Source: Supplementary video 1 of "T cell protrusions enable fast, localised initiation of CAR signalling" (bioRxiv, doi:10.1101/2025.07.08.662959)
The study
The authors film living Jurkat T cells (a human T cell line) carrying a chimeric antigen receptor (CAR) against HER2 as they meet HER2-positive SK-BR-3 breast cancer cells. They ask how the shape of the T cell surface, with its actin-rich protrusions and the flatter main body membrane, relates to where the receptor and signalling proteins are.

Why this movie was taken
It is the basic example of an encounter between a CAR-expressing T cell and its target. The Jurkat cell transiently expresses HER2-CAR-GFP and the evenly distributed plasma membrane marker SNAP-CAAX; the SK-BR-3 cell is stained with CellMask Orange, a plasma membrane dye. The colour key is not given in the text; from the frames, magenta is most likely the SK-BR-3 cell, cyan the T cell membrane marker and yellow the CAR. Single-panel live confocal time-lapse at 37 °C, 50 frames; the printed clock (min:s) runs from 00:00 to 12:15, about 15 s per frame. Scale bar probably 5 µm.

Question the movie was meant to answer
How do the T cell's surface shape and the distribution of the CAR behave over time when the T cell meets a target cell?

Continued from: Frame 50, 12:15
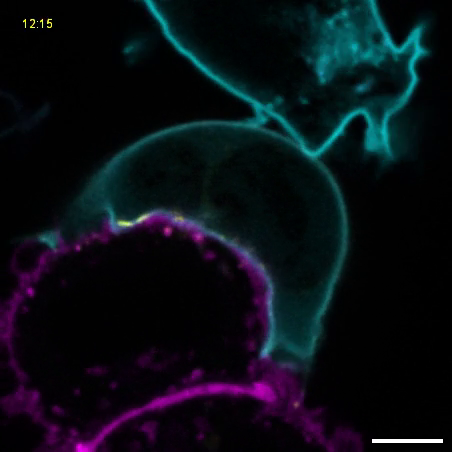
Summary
A CAR T cell finds its target with protrusions, then builds an adhesive contact where HER2 binding can hold the receptor. At 00:00 the Jurkat cell bears sheets and a finger-like process, with its brightest CAR inside and a faint layer on its surface. A thin process appears to touch the SK-BR-3 cell by 00:30. CAR is enriched on the touching protrusion by 00:45, the target's own ruffles pile up there, and the T cell spreads to about 12 µm of apposition by 02:15. It then flattens into a cap until roughly 05:15, its rear smooth while sheets and feet at the rim advance and retract until the end. Actin polymerisation, adhesion and cortical tension probably drive this; none was imaged.

CAR stays in spots and streaks. Its bright signal at the contact rises steeply around 03:15–03:45, stays high though fluctuating until about 08:45, when it dots most of the contact, then falls to about a third by 12:15, ending as a streak of about 2 µm near one flank. CAR on the free dome drops by more than half between 03:15 and 09:15, through recruitment, bleaching or both. The internal pool shrinks from about 06:15 and is gone from the plane by 08:00. A neighbouring cell repeatedly touches the T cell's back, for up to roughly 10 µm, without visible CAR recruitment.

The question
The movie answers partly. Surface shape is clear: protrusions precede contact (00:00–00:30), the T cell then spreads into a smooth-backed cap (02:15–05:15), and protrusive activity persists mainly at the rim (06:30–12:15). CAR becomes enriched at the target contact from 00:45 and remains patchy and changeable there (03:45, 06:30, 09:15, 12:15). Several sites outshine SNAP-CAAX, so folded membrane alone cannot explain them.

Before contact, the faint surface CAR at 00:00 is no higher relative to SNAP-CAAX on the sheets than on the smooth body, so in this plane CAR gathers after touching rather than being preloaded on protrusions. Some clusters may lie in T cell or target protrusions interleaved at the contact, but one optical plane, one encounter and no actin or signalling reporter leave that unproven.

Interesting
1. CAR spots lie on the target side of the SNAP-CAAX line from 02:15; by 11:15 some sit 1–1.5 µm inside the SK-BR-3 cell with CellMask, and by 12:15 the CellMask-bright spots mostly lack CAR. Tumour cells can acquire CAR and T cell membrane by trogocytosis [PMC10749292], and T cells can leave receptor-rich microvillus particles on partner cells [PMC6128830]; embedded protrusions are the alternative. Loss of CAR signal could mean retraction, focus change or acid quenching after uptake. Confidence in their location is high, in transfer moderate to low. Fast volumetric imaging, a pH-resistant CAR tag and cell separation would test this.

2. The internal pool loses CAR and SNAP-CAAX together, and from about 09:15 a SNAP-CAAX patch with weak CAR abuts the contact at the foot of the nuclear cleft. This could mean that the compartment polarises to the contact, as centrosome and receptor vesicles do in cytotoxic T cells [PMC4448150], but focal drift and sloping contact membrane are equally plausible; confidence is low. Photoconverting the pool and imaging in 3D with Golgi and centrosome markers would distinguish these.

3. The rim repeatedly builds and loses feet while the inner contact holds, suggesting continued search beyond stable adhesion. Confidence is high for the cycling, moderate for its purpose. F-actin imaging, Arp2/3 inhibition and HER2-negative targets would test it.

